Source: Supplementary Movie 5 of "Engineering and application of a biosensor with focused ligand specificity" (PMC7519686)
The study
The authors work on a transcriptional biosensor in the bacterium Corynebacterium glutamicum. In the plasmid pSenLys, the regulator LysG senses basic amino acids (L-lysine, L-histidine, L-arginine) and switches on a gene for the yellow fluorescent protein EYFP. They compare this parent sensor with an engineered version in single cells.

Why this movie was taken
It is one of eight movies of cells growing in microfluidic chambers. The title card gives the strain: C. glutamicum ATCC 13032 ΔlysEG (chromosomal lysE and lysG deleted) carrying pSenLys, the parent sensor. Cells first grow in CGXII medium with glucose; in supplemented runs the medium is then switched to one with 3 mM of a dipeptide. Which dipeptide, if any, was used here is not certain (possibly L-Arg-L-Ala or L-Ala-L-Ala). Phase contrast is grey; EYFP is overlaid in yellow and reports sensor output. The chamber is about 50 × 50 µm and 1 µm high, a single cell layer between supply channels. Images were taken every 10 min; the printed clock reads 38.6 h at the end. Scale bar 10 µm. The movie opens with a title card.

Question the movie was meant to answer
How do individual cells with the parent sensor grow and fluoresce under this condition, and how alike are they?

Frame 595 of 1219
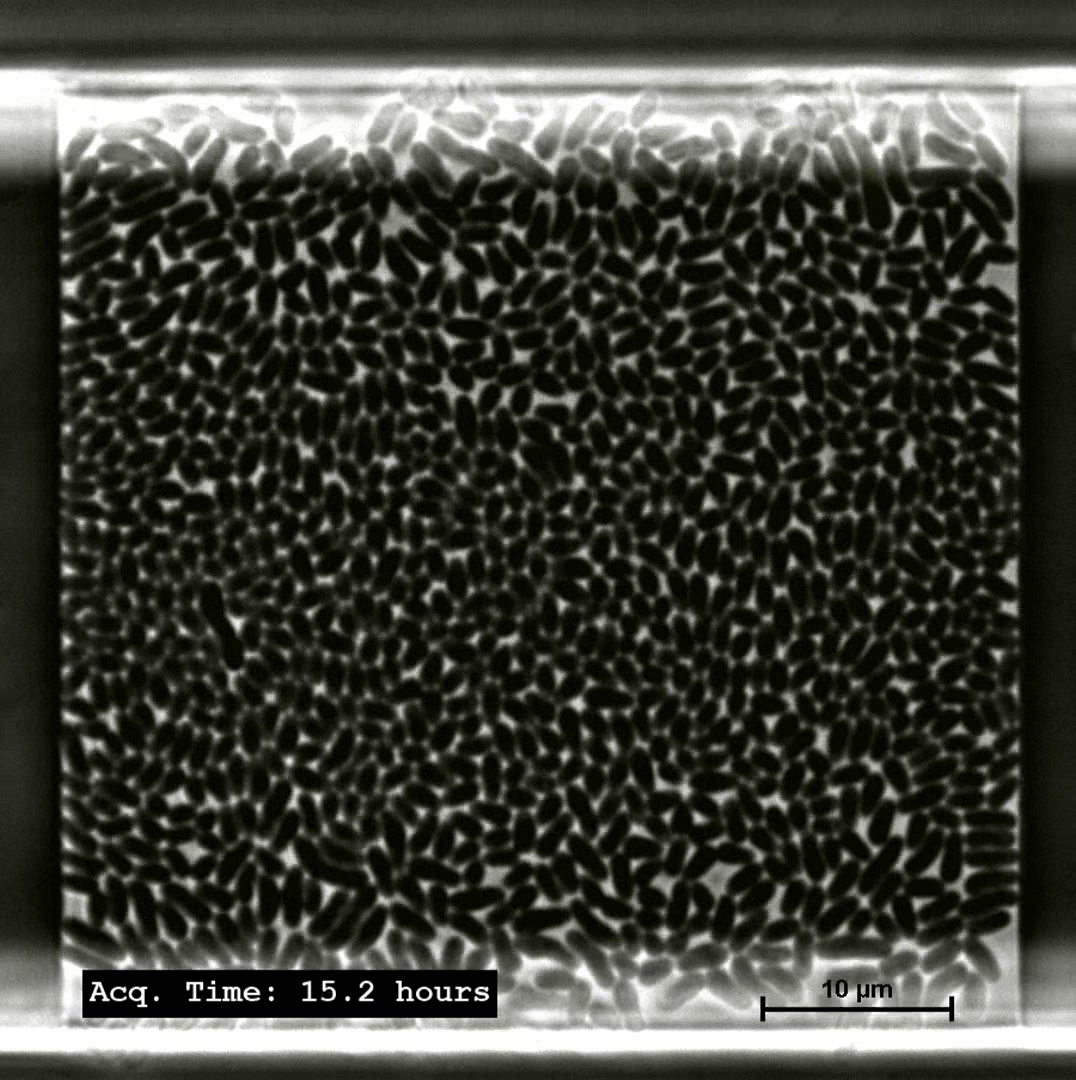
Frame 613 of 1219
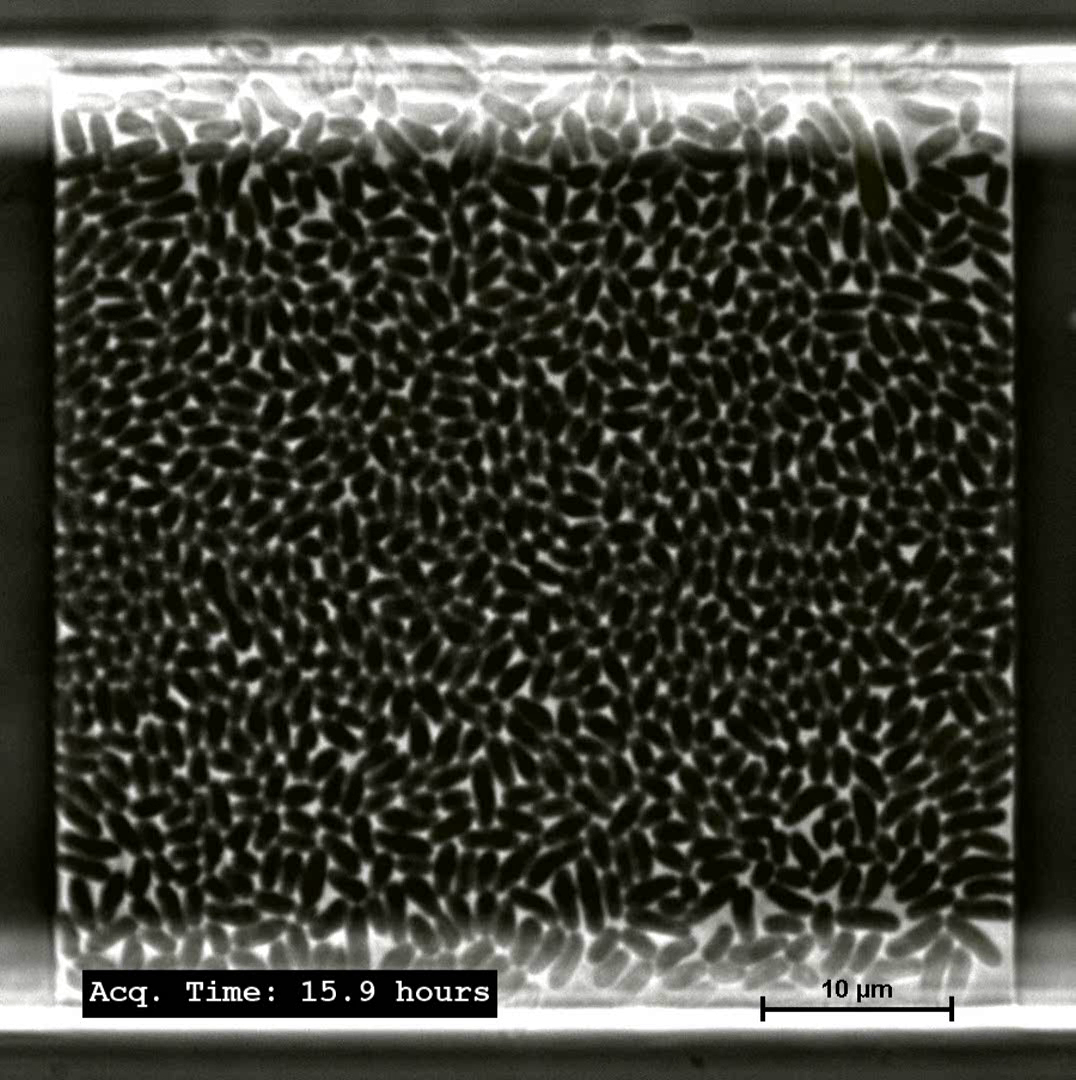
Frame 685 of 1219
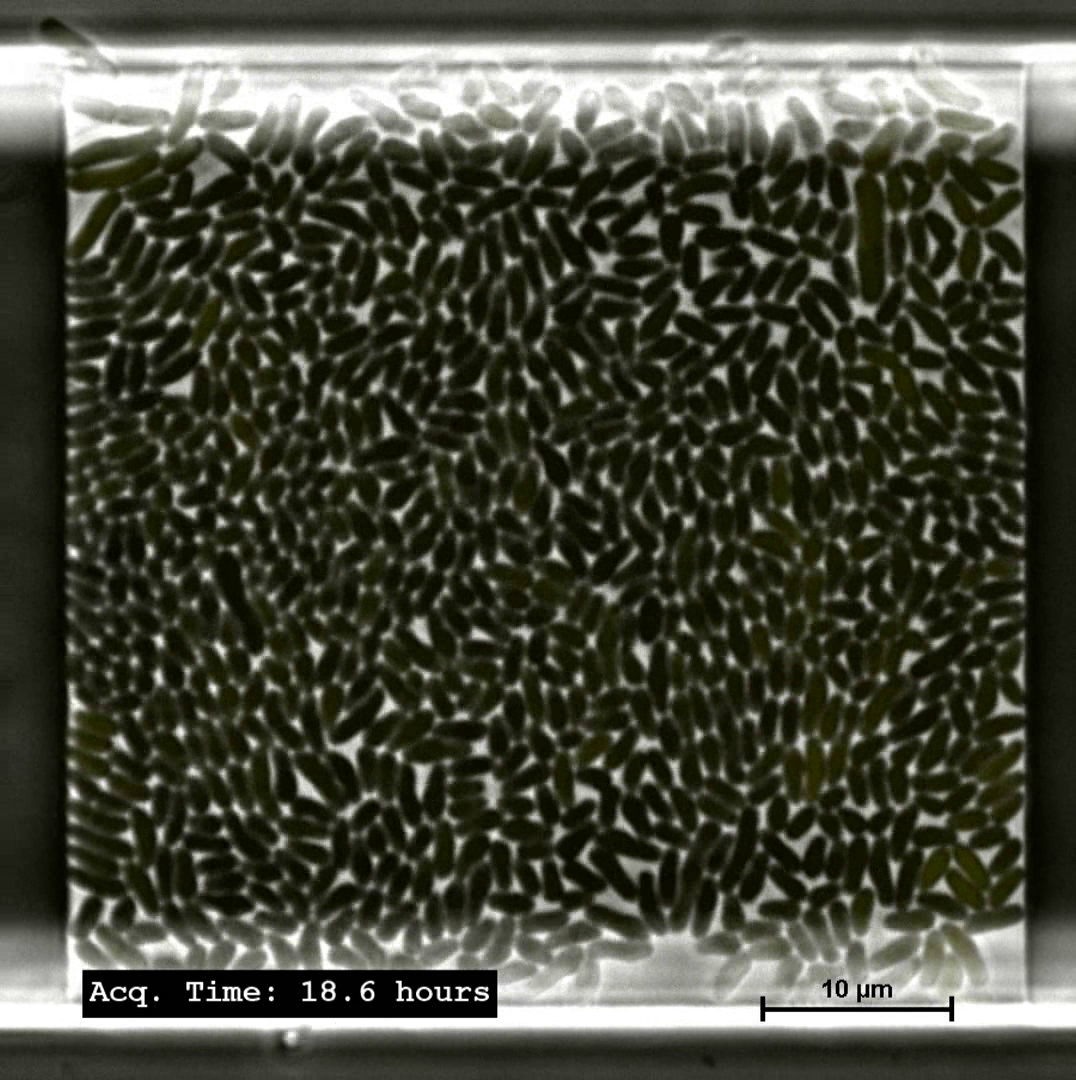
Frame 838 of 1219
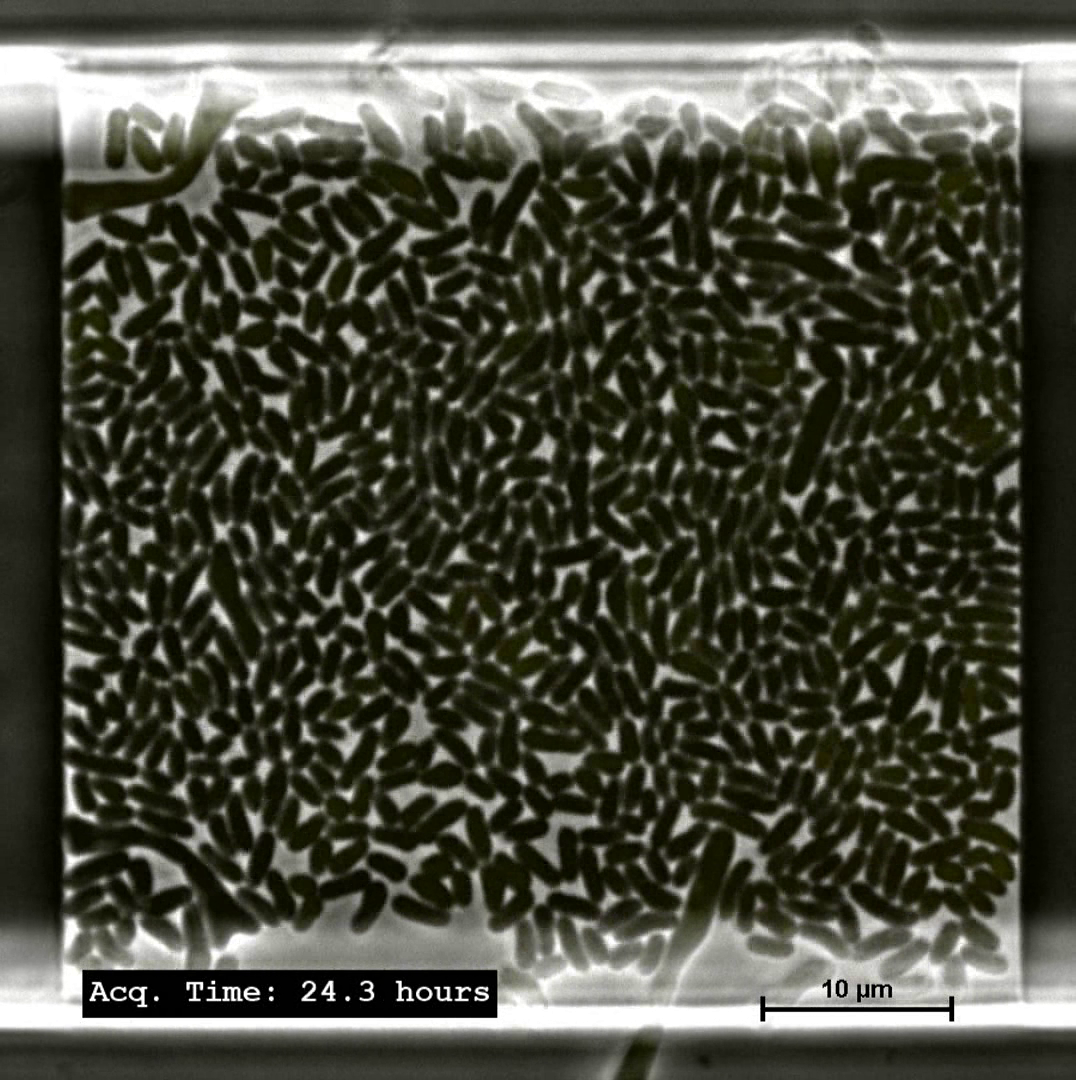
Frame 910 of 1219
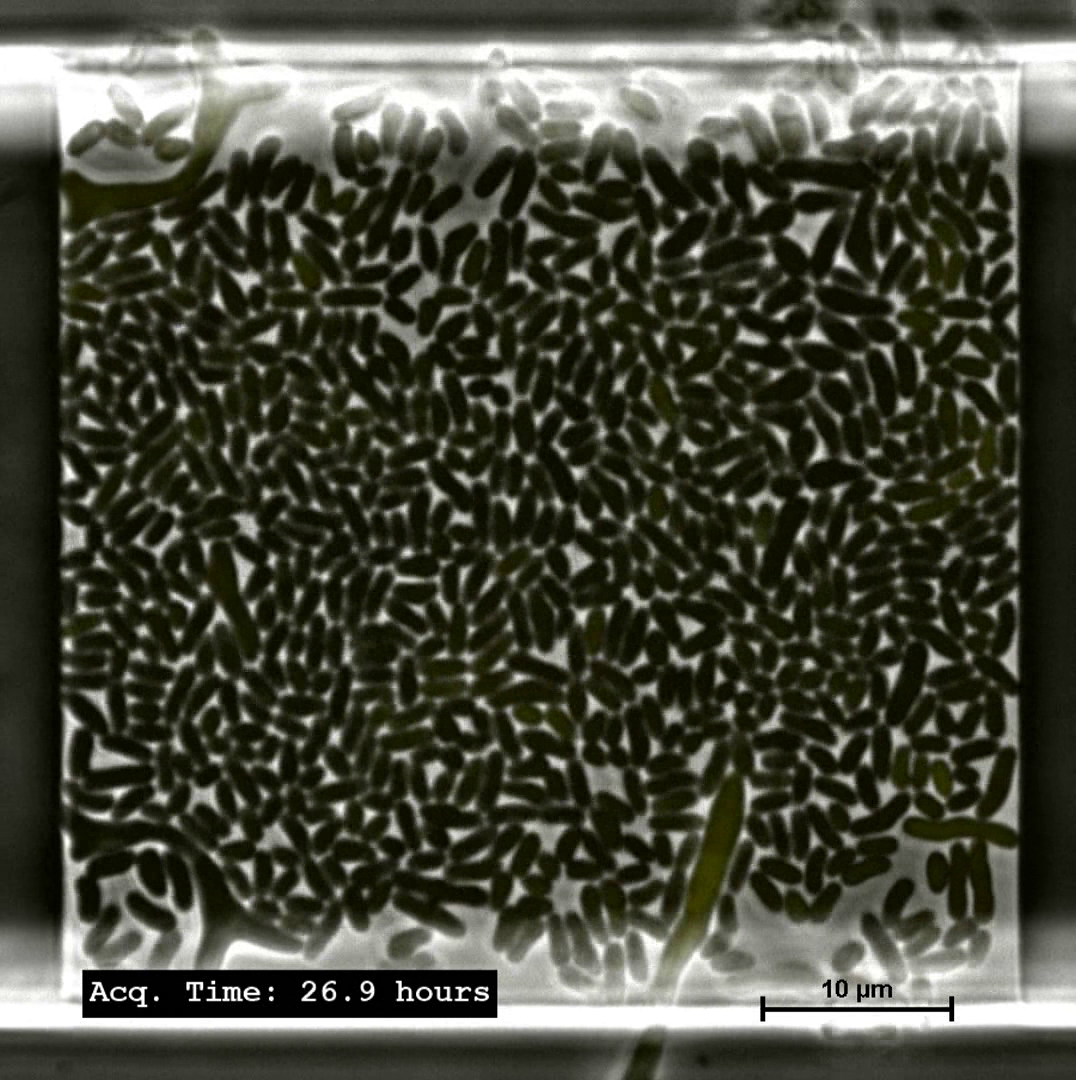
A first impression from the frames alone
Nearly uniform weak EYFP step in the parent sensor after Ala-Ala, then a flat plateau. Seen: EYFP is at background through glucose growth and for the first 0.4 h after the switch, climbs from about 16 h in nearly every cell, levels off by about 18.6 h and holds to 38.6 h. Known: alanine is not among the listed LysG effectors. Inference: LysG may be weakly activated by alanine or the dipeptide, or Ala-Ala metabolism may raise basic amino acid pools that cells lacking LysE cannot readily export. The rise coincides with interior cells lengthening, so faster dilution would work against it. The walls also brighten at first, so part of the early step is background, and there is no chamber switched to plain glucose medium.

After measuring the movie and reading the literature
Control dipeptide leaves parent sensor faintly lit
After the medium was switched to one with the supposedly neutral dipeptide Ala-Ala, nearly all counted bacteria in one chamber with the parent sensor brightened faintly within about four hours, while those in one chamber with the engineered sensor did not visibly; the paper already reports this difference, and its cause is untested.

First, what is missing: the test that would decide the cause, a parent-sensor chamber switched to the same medium without Ala-Ala, is not published, and I cannot run it. One result also speaks against a simple reading: in bulk, Ala-Ala does nothing from 0 to 5 mM.

What is seen. In Movie 5, one chamber, no counted cell is lit before the switch or just after it (0 of 808; 0 of 763 at 15.5 h). Lit cells then number 309 of 742 at 16.6 h, 663 of 703 at 17.8 h, 758 of 763 at 19.2 h and 593 of 694 at 38.1 h. The threshold allows for a 2-unit rise in gaps and walls, which then stops. The net signal is 6-8 display units, roughly 5-7% of the Arg-Ala response if displays match. Cells vary by 30-40%, so 'nearly uniform' means nearly all respond, not equally. The plateau sags slightly.

The control. Movie 1, the engineered sensor with Ala-Ala, has no lit cell at 19.2 or 24.6 h (0 of 749 each) and 4 of 627 at the end, although its cells lengthen just as much. But it is a weaker control than I first said: until about frame 676 its display is clipped at the floor, precisely while Movie 5 rises. Only its later darkness counts. Nor is the engineered sensor silent in general: with Lys-Ala, Movie 4 shows a similar weak step in 583 of 626 cells.

What is inferred. The difference between the two Ala-Ala chambers points to wild-type LysG, which the authors say has more background because it opens spontaneously. A small lysine rise would fit; nothing measured it. Direct alanine sensing is disfavoured by the bulk curve. A medium-switch effect remains as good an explanation as Ala-Ala itself. Movie 4's step (+10 units) corresponds to about 4-5 units in bulk; Movie 5's net step should then have shown in bulk, yet did not. Dipeptide depletion in plates could explain that, but is untested.

Novelty. The paper states 'only a very low fluorescence' for pSenLys with Ala-Ala and none for pSenHis, and plots both. Only the timing and the mismatch with bulk are unreported in what I read. Verdict: real and weak, probably LysG-dependent, cause unknown, already in the paper as background; a caution that this negative control is not dark in this one chamber.

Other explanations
1. Medium autofluorescence, lamp or display drift (about 20% as the whole cause; it does explain about 2 units). For: gaps and walls rise too, recordings are joined, Movie 1 is clipped when it matters and visibly changes display near frame 679. Against: in Movie 5 background stops at 9.5 while cells go on to 16.5; Movie 1 remains dark after clipping ends.
2. Effect of the medium switch without Ala-Ala (about 40%). For: no parent-sensor mock switch; flat bulk dose response. Against: it persists about 20 h under perfusion.
3. Alanine or Ala-Ala acting on LysG directly (about 5%). Against: flat bulk dose response.
4. Cell lengthening or slower dilution (about 5%). Against: Movie 1 cells lengthen equally (33 to 40 px; Movie 5 34 to 40 px) without brightening visibly; brightness-length correlation is -0.10 to 0.04 from frame 613 on.
5. Trace lysine compound in the stock (about 10%). For: would favour pSenLys. Against: flat bulk response, if the same stock was used.
Rivals overlap (2 and 5 can act through LysG), so these do not sum to 100%.

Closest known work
PMC7519686 (source, opened): same experiment; reports and plots low pSenLys and no pSenHis fluorescence with Ala-Ala and explains pSenLys background by LysG's open form. Left as new: only the timing (dark, step at about 16.5 h, plateau) and the mismatch with the flat bulk curve.
PMC7593625 (opened in part): pSenLysG in the same ΔlysEG strain; basal fluorescence said to be very similar to the empty plasmid and plasmid-free strain. Same background question; no Ala-Ala chamber in the passages read.
PMC3446311 (tried from memory; not in the open collection): unread. PMC3895001 and PMC11506072: search entries only.

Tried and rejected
Background as the whole cause: disfavoured, not excluded. Lengthening: disfavoured. Supply gradient between channels: row medians nearly equal at onset; the right-hand columns were brighter instead. Pre-switch rise: Movie 5 drifts 7.8 to 8.2 but Movie 1 drifts 7.2 to 7.9, so non-specific.
Corrected from the first version: '96% of cells by 16.6 h and 100% by 17.1 h' used a threshold not corrected for the background step; corrected counts are 309 of 742 and 523 of 724. Movie 1 was called a flat control throughout; it is clipped until about frame 676. pSenHis was treated as lysine-blind; Movie 4 shows it is not wholly so.
Counter-signals in Movie 1: 78-143 h-independent late increases are small (10-23% of cells pass its own 99th percentile at 1027-1117), but only 1 of 790 and 4 of 627 pass 11.5 (frames 1117, 1207), and the visibly yellow object is a swollen, granular cell at the right wall. First scripts failed and were rerun.

